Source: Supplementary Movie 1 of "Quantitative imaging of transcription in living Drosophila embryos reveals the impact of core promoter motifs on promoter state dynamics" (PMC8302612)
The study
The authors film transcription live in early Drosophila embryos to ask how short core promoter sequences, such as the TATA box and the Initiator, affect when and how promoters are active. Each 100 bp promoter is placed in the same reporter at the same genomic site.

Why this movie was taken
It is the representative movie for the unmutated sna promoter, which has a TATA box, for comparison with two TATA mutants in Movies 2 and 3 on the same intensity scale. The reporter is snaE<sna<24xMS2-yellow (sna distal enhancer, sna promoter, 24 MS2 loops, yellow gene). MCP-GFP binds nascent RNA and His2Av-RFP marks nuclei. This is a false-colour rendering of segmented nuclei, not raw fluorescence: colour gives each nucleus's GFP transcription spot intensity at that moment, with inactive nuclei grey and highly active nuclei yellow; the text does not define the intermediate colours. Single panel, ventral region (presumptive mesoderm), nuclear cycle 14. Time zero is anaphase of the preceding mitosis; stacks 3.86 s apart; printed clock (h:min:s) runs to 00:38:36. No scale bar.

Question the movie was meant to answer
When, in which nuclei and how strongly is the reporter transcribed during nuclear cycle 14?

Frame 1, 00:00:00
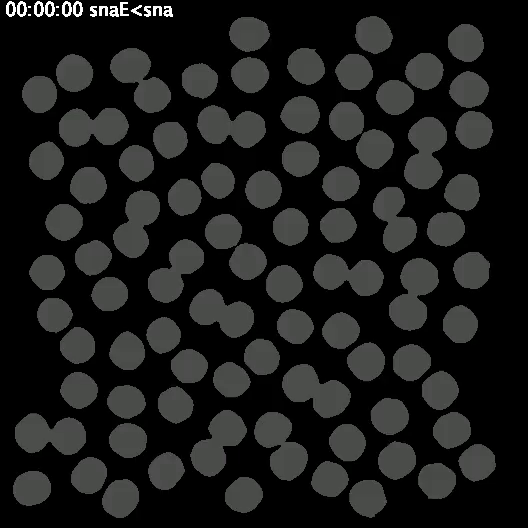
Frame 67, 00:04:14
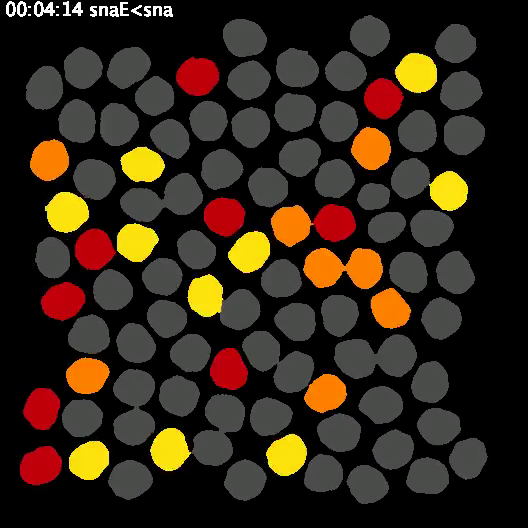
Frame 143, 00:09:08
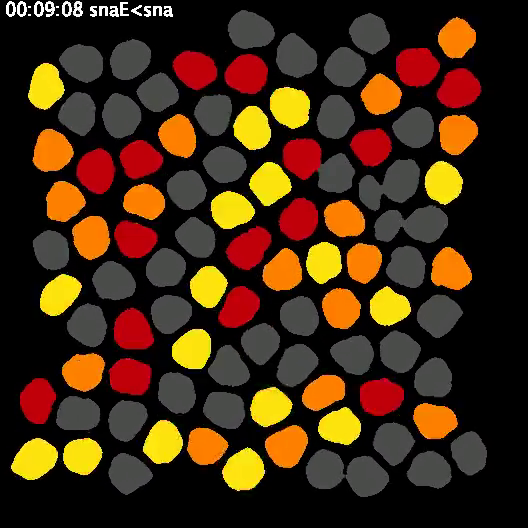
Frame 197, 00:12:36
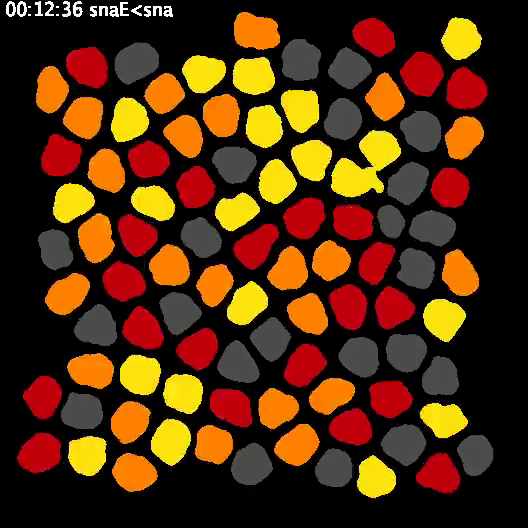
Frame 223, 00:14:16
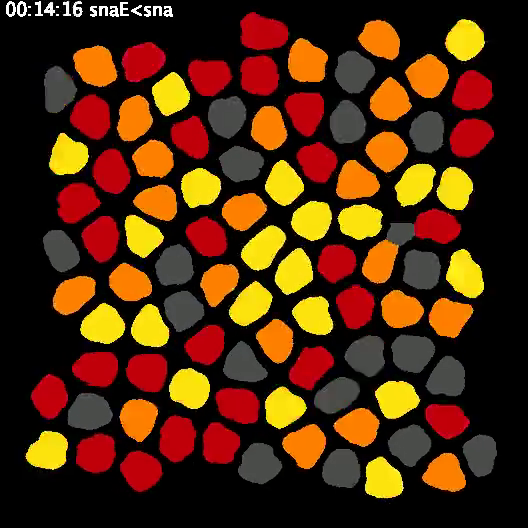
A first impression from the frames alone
Recruitment follows roughly a short lag plus one memoryless slow step of about 8 min. Seen (counts in the notes): silent nuclei of about 93 are 66 at 4:14, 42 at 9:08, 23 at 12:36, 20 at 14:16, 14 at 15:41, 12 at 18:16 and 7 at 22:00. Inference: with a lag of about 1.5 min, the negative log of the silent fraction divided by elapsed time is nearly constant, about 0.10 to 0.13 per minute at all seven times. This is the pattern expected if each promoter waits for one dominant random step. It contrasts with a peaked distribution expected from several similar steps. Caveat: these are nuclei active now, not ever-started nuclei. Correcting for about 5% flicker would raise the later rates, so the hazard may increase modestly with time. If it holds, the shared lag and the single rate are two separate quantities that a TATA mutation could change.

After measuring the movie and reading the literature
Gene switch-on after division is not one-step
In one embryo, all 93 nuclei switched the reporter gene on at widely scattered times, but their chance of starting rose more than twofold after about ten minutes, so a single random step does not fit, and the paper already models this wait as one to three steps.

What is missing. There is no second sna embryo among the movies and nc13 is not shown, so what causes the timing is untested.

What was claimed. Silent nuclei seem to vanish at a constant rate after a 1.5 min lag, as if each promoter waited for one random event of about 8 min.

The counts are right. Tracking 93 of 93 nuclei reproduces all seven of the reader's counts, and the quoted statistic stays at 0.10-0.13 per min.

The inference is not supported. A nucleus silent now may have started and paused; 5-8% of started nuclei are silent at any moment. This floor hides the late part of the curve. When each nucleus is scored once, at first sustained activity, the statistic climbs from 0.10 at 9 min to 0.22 at 22 min. Before 9 min the two measures agree. The spread of waits is too narrow for one step (CV 0.72, expected 0.82-1.22). The rate of starting is about 0.1 per min until 10-10.5 min and 0.25-0.28 after, in 4 of 4 sustained-onset rules, with no constant-rate simulation of 1,000 as extreme. TATAlight behaves similarly in 3 of 3 rules, and two raw movies of other promoters show it more weakly. TATAmut has too few onsets. So 3 of 4 other movies repeat the rise, none of them the same promoter.

The lag. Nuclei are already 85% of full size in Movie 1's first frame, and median onsets are about 3.3-3.5 min earlier than published. The printed clock may start late; embryo variation, a different onset rule, and the early starts in Supplementary Fig. 4d leave this open.

What explains it. The authors' account is one to three similar steps. My fit gives about 3.2 min per step and 2.3 steps; Supplementary Fig. 10 gives about 230 s. Against it, an abrupt rise in rate fits 9 AIC better (p=0.01 with refitting; 0.046-0.074 by a simpler statistic). Early and late groups of nuclei, perhaps from active and inactive mothers, fit well too, but I found no clustering. These cannot be separated here.

Published status. The paper plots the activation curves and models this wait. Dufourt 2018 had already split it into a shared lag plus random steps, with the exponential as the one-step case. What is left is a possibly sharper late rise in one embryo.

Side warning: in Movies 1 and 2 the red, orange and yellow shades do not persist between sampled frames, so only grey versus coloured was used.

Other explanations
R1, reader's single step of about 8 min after 1.5 min: silent-now arithmetic fits (7 of 7 times) and fitted mean is 7.2 min; first-onset tests reject it. About 10%, allowing for one embryo.
R2, one to three equal steps (paper's model): my fit 3.2 min per step and about 2.3 steps, 36% one-step and 64% three-step; published b about 230 s for sna. Misses the sharpness of the late rise (p=0.01). About 45%.
R3, early and late nuclei (means 4.3 and 13.0 min; 52% and 48%), perhaps daughters of active and inactive mothers: two-gamma AIC 545.7. Against: no spatial clustering at 1, 2, 4 or 6 neighbours (p 0.13-0.41) and none in 38 nearest pairs at time zero (p=0.25), though those pairs are only guessed sisters. About 25%.
R4, hazard changing with time for all nuclei (input, replication or detection): best single description in Movie 1 (AIC 542.9). Against: change times differ, 10-10.5, 16.5-19.5, 11-11.5 and 15-16 min. Untested for focus or detection change, because the movie is rendered. About 15%.
R5, tracking or flicker artefact: result holds for 2/3, 3/4, 6/8 and 12/16 rules. Under 5%.

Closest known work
PMC8302612 (source, opened): same reporter and same wait, modelled as one to three equal steps. Differs: pooled embryos; no TATA-mutant step values.
PMC6281682 (Dufourt 2018, opened; nearest earlier): snaE MS2 reporter; activation time written as a shared deterministic lag plus a random time of up to three equal steps, the exponential being the one-step case; active- and inactive-mother nuclei fitted separately. Differs: Zelda sites and memory, not TATA.
PMC8897465 (opened passages): same mixed-gamma model, for GAF bookmarking.
PMC8754644 (opened passages): first-burst timing with mutated TATA and other core elements; no step model seen in the passages read.
Left as new: only a possibly sharper late rise than equal steps give, in one sna embryo.

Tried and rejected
First-ever-coloured onset: dominated by single-frame flashes, though lag+exponential fits it best.
Spatial domains or nearest pairs: no clustering; spatial R2 0.04.
Colour as intensity: in Movies 1 and 2 (2 of 2 tested) red, orange and yellow are each about one third, and uncorrelated between successive sampled frames (r=-0.005 and -0.010; same colour 33%). Minutes-long spot signals should persist, so shade was not used, only grey versus coloured. Cause of this is unknown.
A TATAmut gamma fit returned -inf and was ignored. The early lag-gamma KS bootstrap was replaced by the mixed-gamma tests of a check.

